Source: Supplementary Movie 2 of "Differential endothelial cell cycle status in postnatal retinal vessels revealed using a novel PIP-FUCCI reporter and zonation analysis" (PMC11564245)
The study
The authors characterise a fluorescent cell cycle reporter, PIP-FUCCI, in cultured primary human endothelial cells and in blood vessels of the postnatal mouse retina.

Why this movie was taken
It is one of three movies (Supplementary Movies 2-4) in which cultured cells are tracked in different cell cycle phases; this one is for G1. The cells are HUVEC (human umbilical vein endothelial cells) infected with PIP-FUCCI lentivirus. The reporter has a nuclear localization signal. Green is mVenus-Cdt1(1-17) and red is mCherry-Geminin(1-110). Green alone is read as G1/G0, red alone as S, and both together (yellow/orange) as G2. The caption says a green line marks the migration trace of the tracked cell; which cell that is cannot be told from the two frames available. Single panel, inverted microscope, 20x objective, 37 °C and 5% CO2, one frame every 10 min, printed clock 0 to 1020 min. Scale bar 20 µm. No drug treatment or wound is described.

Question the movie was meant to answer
How does an endothelial cell move while it is in G1, for comparison with cells in other phases?

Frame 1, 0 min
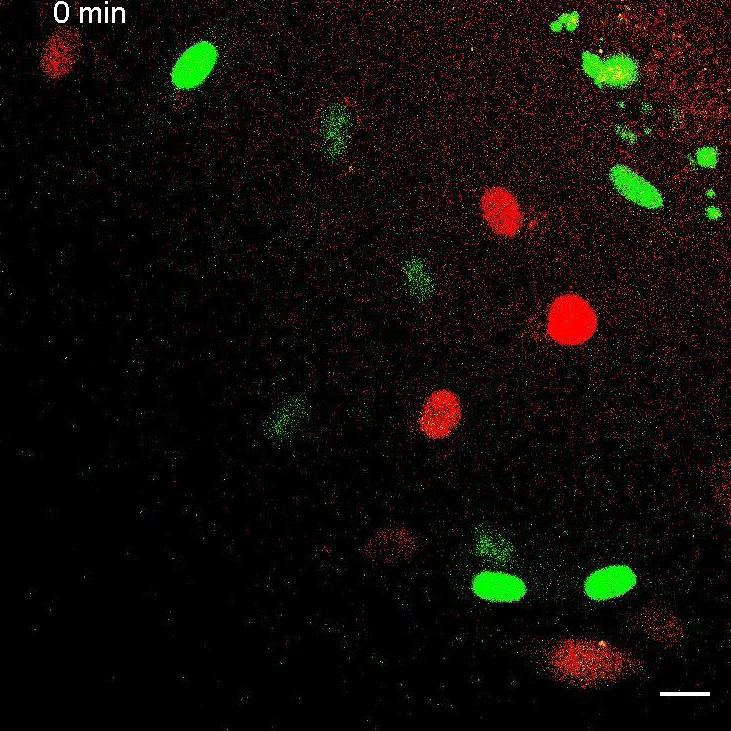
These are primary human endothelial cells crawling on a dish, asynchronously cycling, with a reporter that lights only their nuclei. Cell bodies, junctions and uninfected neighbours are invisible, so nuclear displacement must stand in for migration. From other work, the Cdt1(1-17) fragment carries a PIP degron: once replication loads PCNA onto DNA, CRL4-Cdt2 ubiquitinates the fragment and it is destroyed, then it reaccumulates in G2. Geminin(1-110) behaves differently, being degraded through APC/C-Cdh1 in G1 and building up from about S-phase onset. The experiment asks how a cell moves during G1.

The population is already mixed. Several compact oval nuclei, about 20 µm long, carry strong mVenus-Cdt1 alone, so they are in G1 or G0, which the reporter cannot separate. Two lie close together and could be recent sisters, but no division has been seen. Other nuclei carry mCherry-Geminin alone and read as S phase; the brightest is large and round, consistent with DNA content rising. One Geminin nucleus has scattered Cdt1 signal, too weak to call G2. Faint nuclei probably reflect differing lentiviral expression as much as phase. The small mVenus-bright fragments in one corner resemble dying cells or debris, so I would not assign them a phase. Motion cannot yet be judged.

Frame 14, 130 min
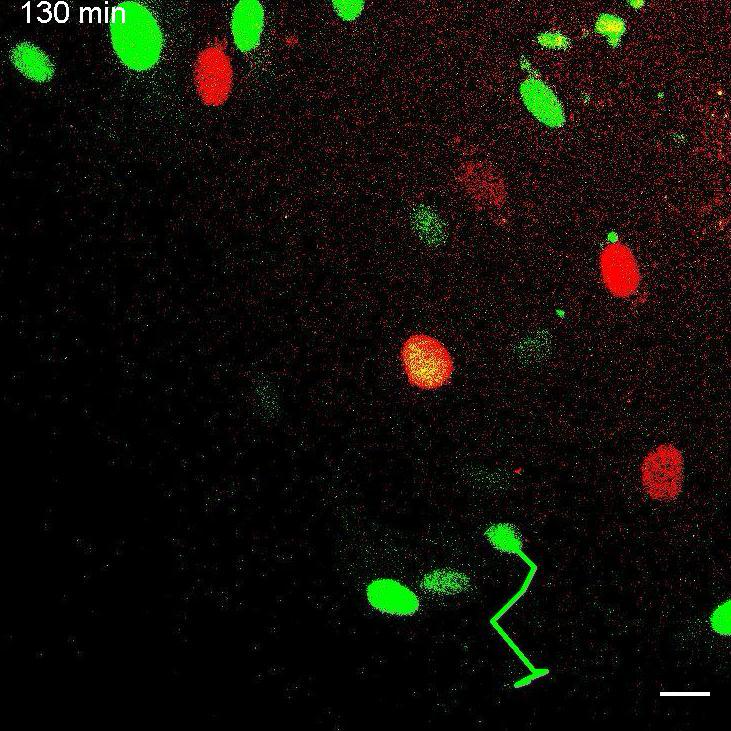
At least two cells divide, another passes from S into G2, and the tracked cell emerges as a young G1 cell. One compact Geminin nucleus spreads into a large dim haze by 20 min, then loses its signal by 40 min, as expected when the nuclear envelope breaks down and APC/C destroys Geminin at mitotic exit. Faint mVenus-Cdt1 nuclei, probably its daughters, appear nearby. My S-phase reading of that cell was therefore probably wrong; it was likely late G2 with weak Cdt1. A dimmer Geminin cell near the Cdt1-bright pair does likewise: compact at 60 min, a haze at 70–80, gone by 90.

The brightest Geminin nucleus begins to gain Cdt1 at about 60 min, clearly by 90, and keeps Geminin, so PCNA-coupled degradation has probably ended with replication.

The tracked cell probably comes from a division already under way at 0 min: that cell's diffuse Geminin is gone by 10 min, leaving two faint Cdt1 patches, and one Cdt1 nucleus is followed from 40 min. It brightens as it zigzags roughly 60 µm net in about 80 min, so early G1 does not prevent fast migration. The two Cdt1-bright neighbours separate, each travelling over 40 µm.

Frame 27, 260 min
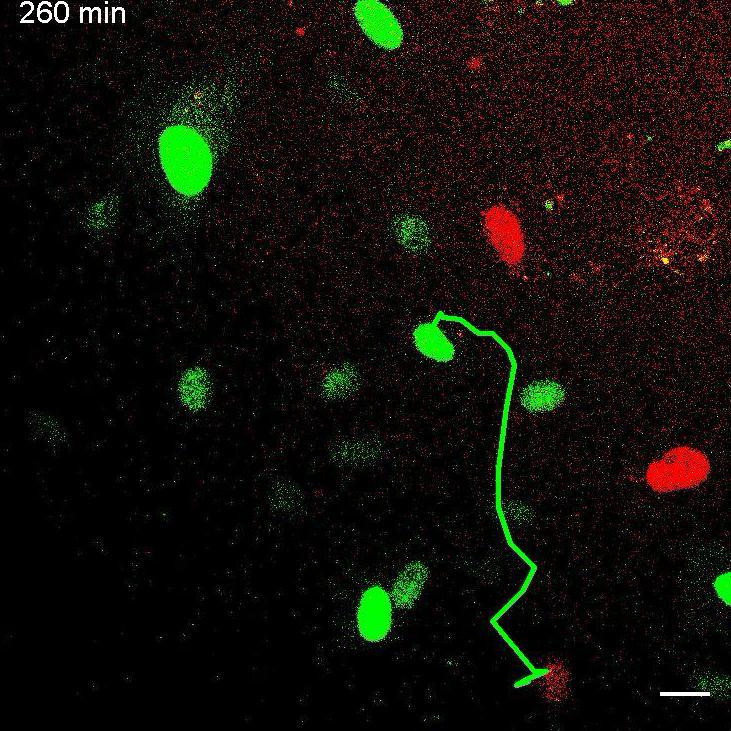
Mitoses continue, and the tracked G1 cell runs fast, then slows and turns. Its nucleus covers about 50 µm nearly straight by 170 min, with a last step of about 24 µm in 10 min, curves away, then doubles back, at roughly half the average speed. It stays Cdt1-only, so this change happens without a visible phase switch. Probably its leading edge repolarises, perhaps on contact with cells we cannot see. The bright Cdt1 cell with a dimmer companion moves only about 10 µm net, so G1/G0 state alone does not set speed.

The double-positive cell divides: its Geminin spreads into a haze at 150 min and is gone by 170, leaving two faint Cdt1 nuclei that brighten as they move apart to roughly 140 µm. This confirms the G2 call. A Geminin-only cell rounds at 220 min, spreads into an elongated haze at 230–240 and is gone by 260, having shown no Cdt1 beforehand; another near the edge does likewise around 200 min. Both probably entered mitosis, so Geminin alone is again not reliably S. A third Geminin nucleus brightens, suggesting continued accumulation.

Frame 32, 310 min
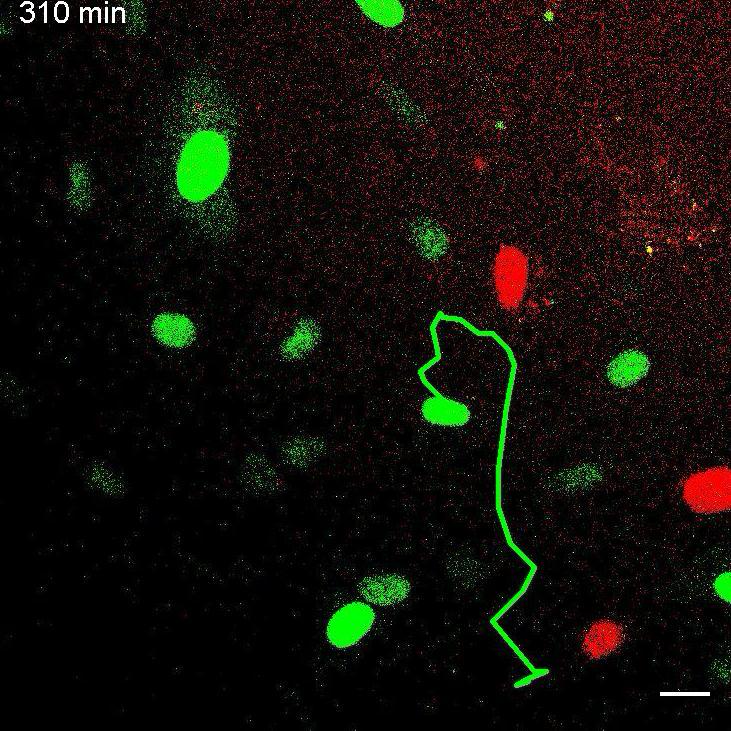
The tracked G1 cell has completed its turn and is now migrating steadily in nearly the opposite direction to its earlier run. Its nucleus moves about 28 µm in 50 min, roughly 6 µm per frame, bowing only gently. It stays bright for Cdt1 with no Geminin, so reversing direction needed no visible phase change. A new leading edge has probably stabilised, though contact with an unlabelled neighbour could also have redirected the cell.

The two probable daughters of the former G2 cell keep brightening with Cdt1 and travel about 25 and 36 µm, now roughly 184 µm apart, so they too are motile in G1. The brightest Cdt1 cell hardly advances, and faint mVenus around its nucleus outlines its body, probably because of very high expression.

The dim Geminin nucleus near the track's start brightens and moves about 26 µm, consistent with S-phase accumulation. The two bright Geminin cells move less and show no Cdt1 gain. No clear new mitosis occurs.

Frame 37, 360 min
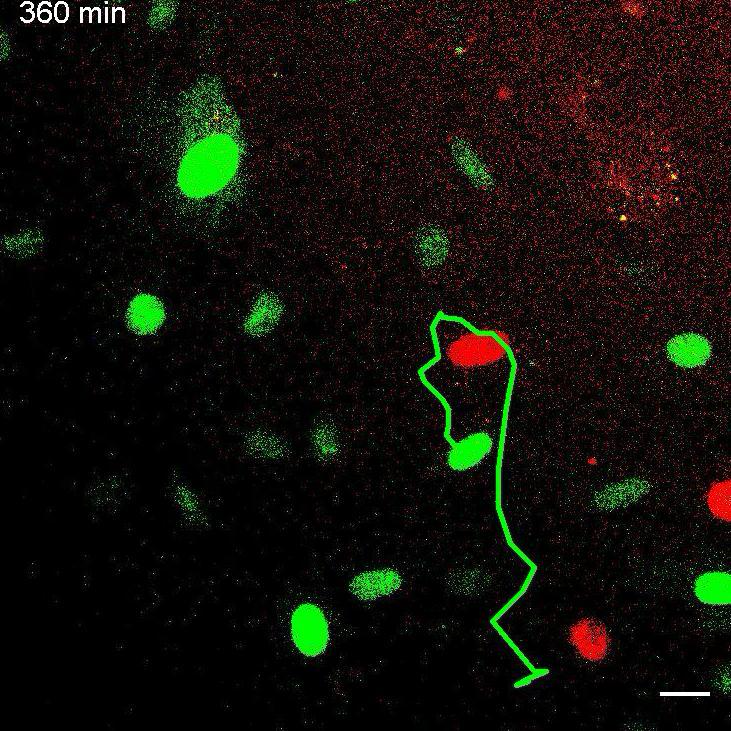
The tracked endothelial cell remains in G1 and pauses briefly before changing heading again. Its nucleus slows from about 5 to 3 µm per frame by 340 min, then turns sideways and covers about 6 µm in the last step, for roughly 19 µm net. At first it travels broadside, then tilts as the path bends. Slowing and rotation before a turn suggest actomyosin forces shifting as a new front forms, though the front itself is unlabelled. Cdt1 stays strong without Geminin.

The Geminin-only cell near its old track, slow earlier, now moves about 32 µm while its nucleus rotates nearly 90°, without gaining Cdt1. If it is in S phase, it outpaces the G1 cell here, so speed varies within a cell while its reporter state holds.

The bright Cdt1 cell beside its dimmer companion makes a sudden 16 µm shift at 330 min, then partly returns as the pair separates. The very bright Cdt1 cell barely advances. No mitosis or clear phase switch appears.

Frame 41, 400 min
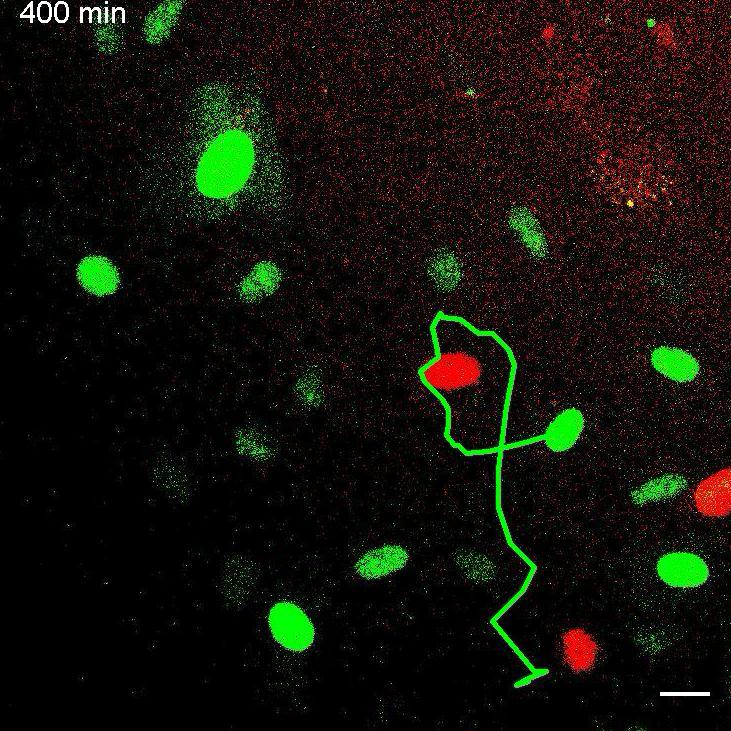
The tracked G1 cell follows its pause with a sprint on the new heading, so the slowing noted earlier looks like repolarisation rather than loss of motility. Its nucleus moves about 6 µm by 370 min, then roughly 14 µm in each of the next two frames, crossing its own earlier path before slowing to about 4 µm in the last step. It advances partly broadside, suggesting that nuclear orientation need not follow the direction of travel. Cdt1 stays strong without Geminin, so a threefold speed change fits within one reporter state; a new protrusion gaining traction is the likely cause, though it is unlabelled.

The brighter daughter of the former G2 cell also moves fast, covering about 24 µm and drawing away from a dimmer G1 neighbour, whereas the bright G1/G0 cell that has lately left its dimmer companion moves only about 7 µm. The formerly fast Geminin-only cell slows to about 13 µm. Near the edge, a Geminin nucleus shows sparse Cdt1 signal by 390–400 min, possibly the start of reaccumulation as replication ends, but too weak to call G2. No mitosis is visible.

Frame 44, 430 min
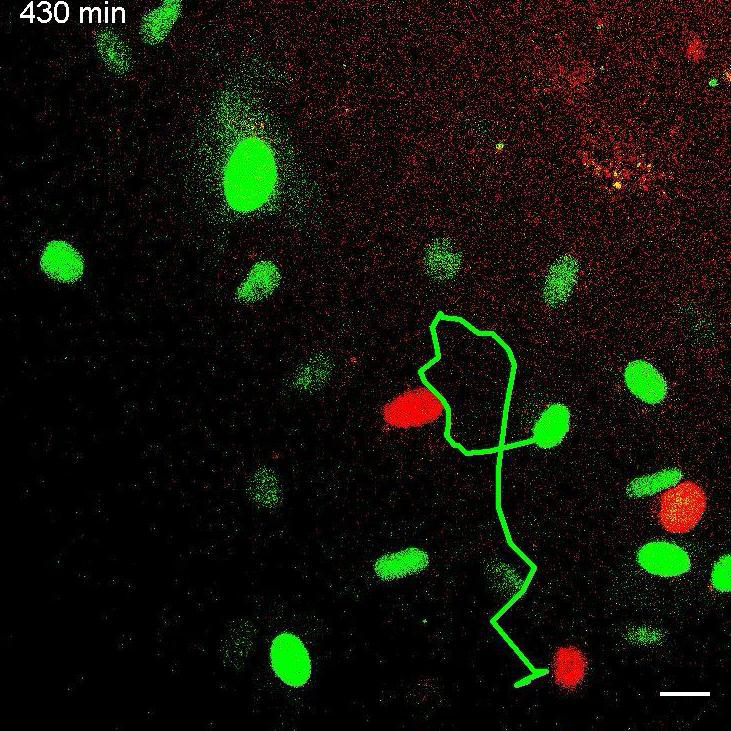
The tracked G1 cell has stalled and begun to back up, so its sprint lasted only about 30 min. Its nucleus holds still until 410 min, then creeps back along its own path, ending about 5 µm from where it started. Cdt1 stays strong without Geminin, so this too is a change within one reporter state. The reversal coincides with neighbours approaching: two bright Cdt1 nuclei move about 9 and 14 µm toward it, and another enters from the edge. Nuclei about 40 µm apart could belong to touching cells, so contact-driven protrusion collapse, or a pull through junctions, is plausible but unseen.

Other G1/G0 nuclei range from nearly stationary to about 23 µm, while the Geminin-only cell accelerates again to 22 µm. The incoming Geminin nucleus keeps its sparse Cdt1 throughout, strengthening the case for reaccumulation at the S/G2 transition. It draws up against a narrow G1 nucleus, perhaps deforming it. No mitosis appears.

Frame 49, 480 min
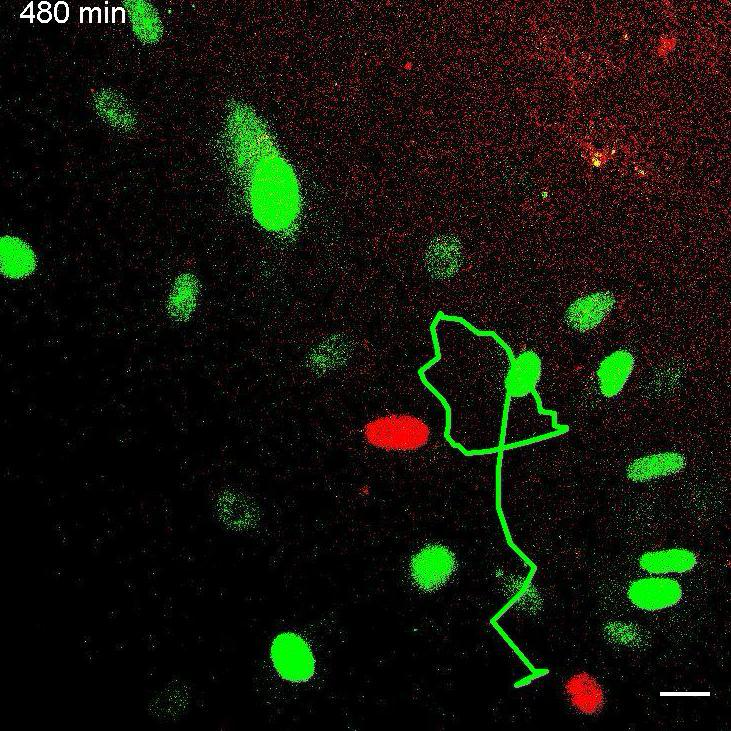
The tracked G1 cell has turned its hesitant backing-up into a committed new run. Its nucleus creeps about 3 µm per frame until 460 min, then takes steps of roughly 5 and 10 µm, ending about 24 µm away beside its own earlier track. Cdt1 remains strong without Geminin. A G1 neighbour rotates and stays about 40 µm away, so simple contact repulsion looks less likely; repolarisation or junctional pulling remains possible.

The Geminin cell with sparse Cdt1 enters mitosis: its signal spreads into a haze at 450 min, as expected after envelope breakdown, fades by 470 and is gone by 480. I should have read it as G2 with weak Cdt1 rather than S/G2. Its daughters are not yet identifiable. The adjacent G1 nucleus stays narrow, so that neighbour need not have deformed it.

The very bright Cdt1 cell now advances about 13 µm, its extranuclear mVenus narrowing behind the nucleus, probably a retracting rear. Another G1 nucleus turns irregular at 470, then round and brighter, possibly through cell contraction.

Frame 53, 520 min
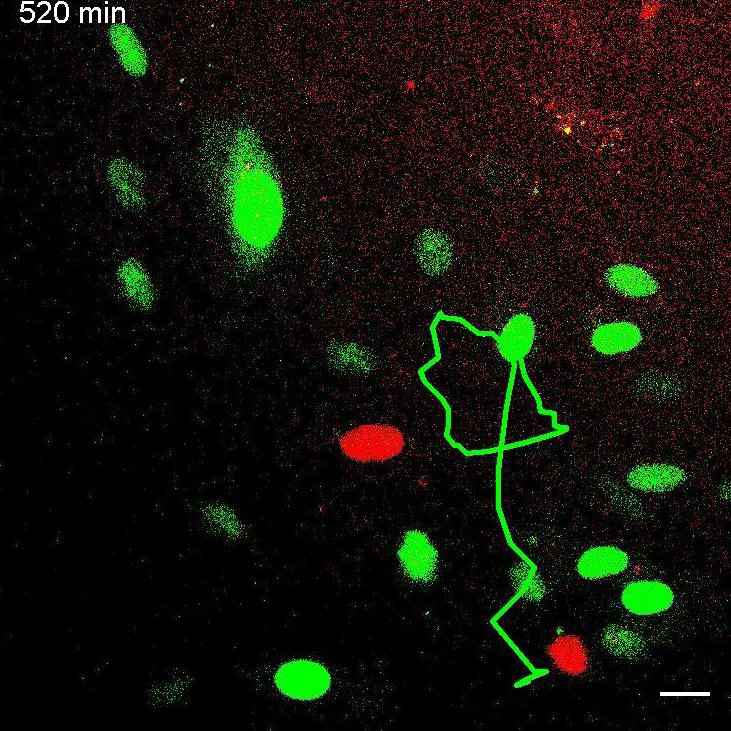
The tracked cell is braking, so its new run has lasted only about half an hour. Its nucleus advances in shrinking steps of about 6, 5, 4 and 2 µm, roughly 15 µm net, and still carries Cdt1 without Geminin. The neighbouring G1 cell travels a similar distance the same way, but mostly after 500 min, as the tracked cell slows. Their spacing holds near 40 µm, so junctional coupling is possible, though shared heading alone does not show it.

Two faint Cdt1 nuclei emerge by 510 min on either side of the narrow G1 nucleus, one at the field edge. They are probably the daughters of the recent mitosis, rebuilding Cdt1 in early G1.

Within a closely apposed G1 pair, one cell slides about 26 µm past its nearly still partner. The very bright cell now has mVenus both ahead of and behind its nucleus, which weakens my retracting-rear reading. No new mitosis or phase switch appears.

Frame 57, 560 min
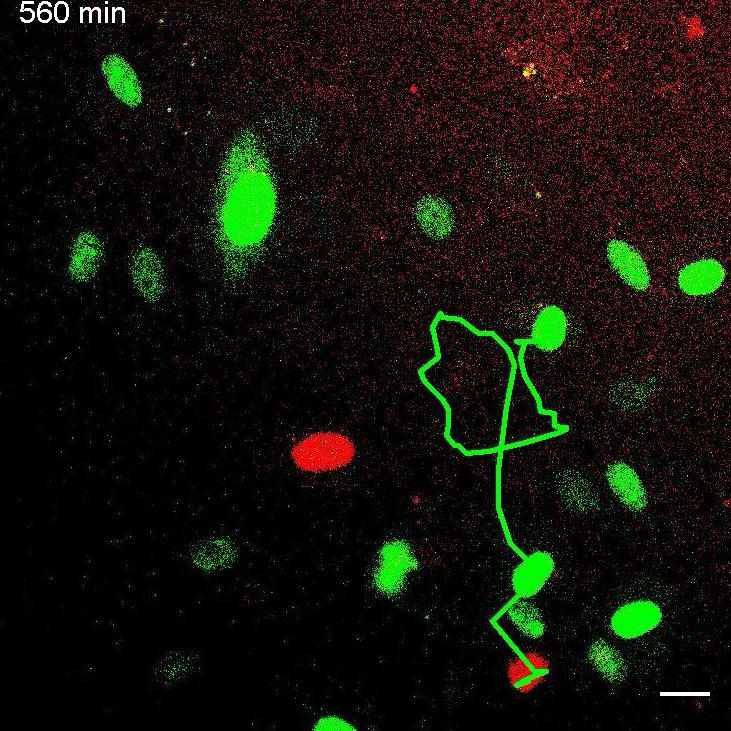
The tracked cell stays in G1 and turns about 90° onto a new heading, so the braking was another pause before repolarisation. Its nucleus slides broadside about 6 and 5 µm, almost stops by 550 min, then takes a 7 µm step along its own long axis, about 14 µm net. Its G1 neighbour keeps pace until 540 min, then leaps roughly 22 µm in the last ten minutes, probably as a stuck rear lets go. Their spacing widens from 40 to over 60 µm, which weakens my suggestion of lasting junctional coupling.

One faint Cdt1 nucleus between the track and the brightest Cdt1 cell dims at 540 min and is undetectable by 550. Such rapid loss fits PCNA-coupled destruction at S-phase entry; Geminin is not yet visible, so defocus remains possible.

Other G1 cells rearrange: two on the far side pass each other, and the apposed pair separates to about 44 µm. The Geminin-only cell travels nearly 20 µm and begins to show a trace of Cdt1 from about 540 min, still too faint to call G2. One G1 nucleus becomes lobed but stays intact, perhaps squeezed by cytoskeletal forces. No mitosis appears.

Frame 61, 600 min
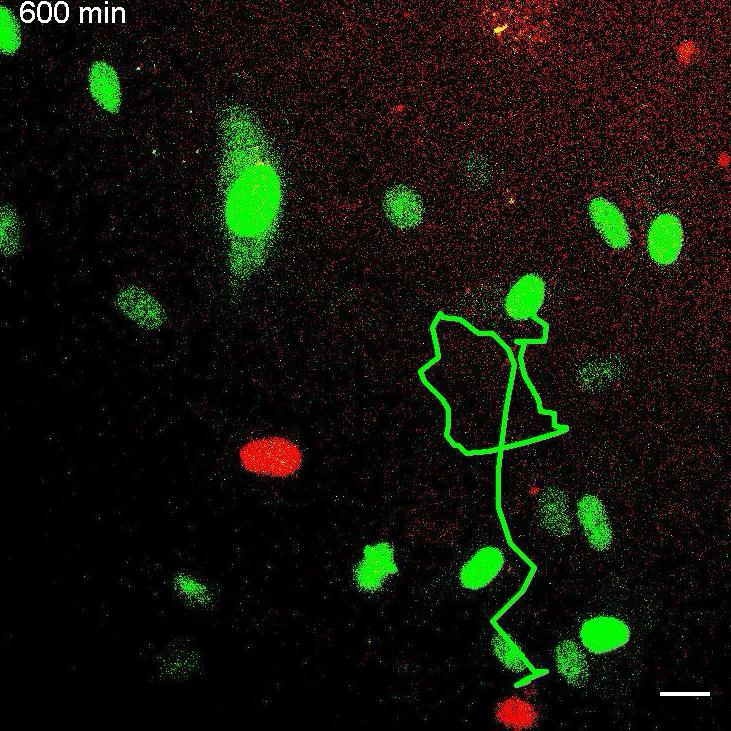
The tracked cell, still Cdt1-positive without Geminin, reverses again and then brakes. Its nucleus sweeps round by well over 90°, taking steps of about 6, 5, 4 and 1 µm, roughly 16 µm net, so its turn-and-pause rhythm continues within G1.

Many cells in this half of the field now share a component of this motion. Two nearby G1 nuclei run almost parallel to the tracked cell for about 19 and 21 µm, and the Geminin cell also shifts 21 µm toward the same side. The very bright Cdt1 cell hardly moves, which argues against stage drift. Junctional pulling or local streaming is therefore plausible, though unseen. The earlier neighbour rotates by nearly 90° and accelerates as the tracked cell slows, yet their spacing stays near 60 µm, so I may have discounted coupling too soon.

The Geminin cell's Cdt1 trace keeps rising slowly while Geminin stays high, so it is probably leaving S phase. The fastest G1 cell travels about 33 µm to the field edge. The lobed nucleus keeps changing outline without fragmenting, favouring mechanical deformation over death. No mitosis appears.

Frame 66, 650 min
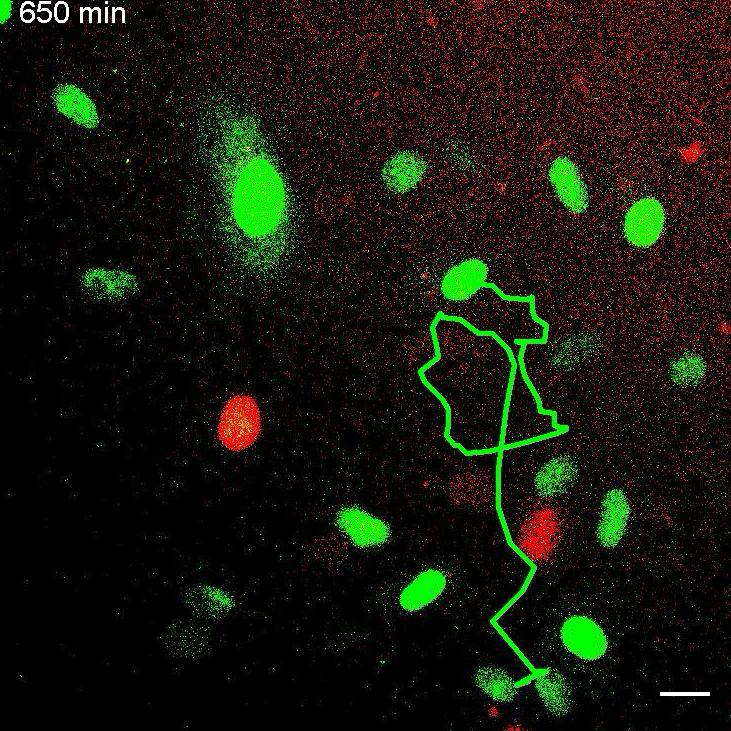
The tracked cell ends its pause with another G1 run. Its nucleus creeps about 1 and 3 µm while rotating toward the new heading, then takes steps of roughly 6, 6 and 10 µm, about 25 µm net. Rotation before acceleration suggests that the cell repolarised first and gained traction afterwards; Cdt1 stays strong without Geminin.

The rotating Geminin cell passes into G2: its Cdt1 more than doubles over these 50 min while Geminin stays high, as expected once replication ends and PCNA no longer drives Cdt1 destruction. It keeps migrating as this happens.

Several neighbours still drift the same way as the tracked cell by about 10–25 µm, while the very bright cell barely moves and another goes the opposite way, so shared motion is partial. The lobed nucleus smooths as it travels, supporting reversible deformation. A dim Cdt1 nucleus beside the old track brightens, as expected in G1.

A Geminin nucleus appears against a G1 nucleus at 630 min and lies about 25 µm away by 640. That is too abrupt for synthesis, so it probably came into focus. Two dim Geminin nuclei become clearer gradually, fitting early S phase.

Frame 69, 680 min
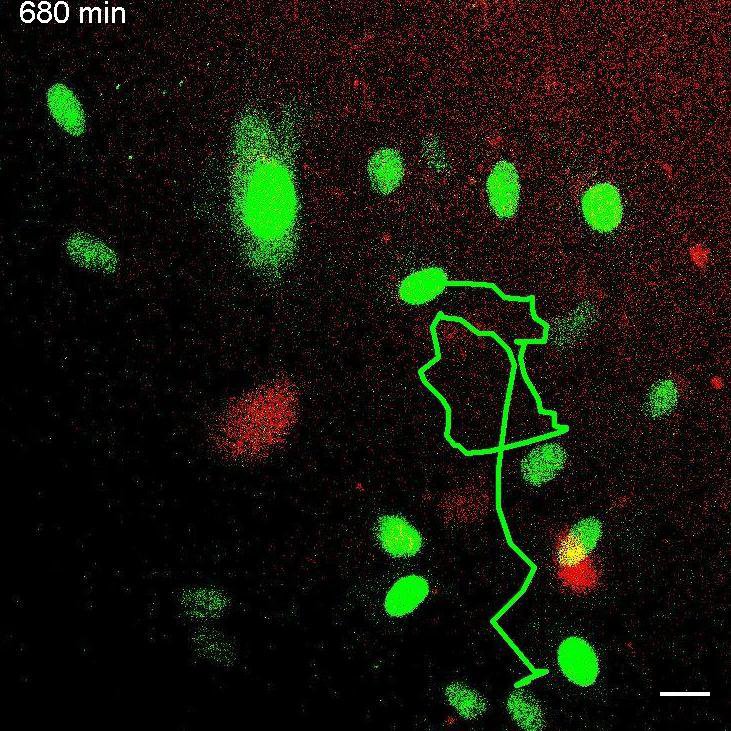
The rotating cell that recently regained Cdt1 enters mitosis. Its nucleus is compact at 660 min, with Cdt1 still rising alongside strong Geminin, then Geminin abruptly spreads into a dim, wide haze by 670, as expected when the nuclear envelope breaks down. Much Geminin remains at 680, so APC/C has probably not yet cleared it. The division confirms that the cell was in G2, which it spent roughly two hours in, migrating for most of that time.

The tracked cell, still in G1, brakes again: its steps shrink from about 9 to 6 to 2 µm, roughly 17 µm net. Two G1 neighbours travel 18 and 26 µm the same way, while a lower one moves about 15 µm oppositely, so any coupling remains local.

Another Geminin cell slides across a G1 cell, probably with one overlapping the other. Both signals coincide only where their nuclei overlap, and the nuclei partly separate by 680 min, so this is not G2.

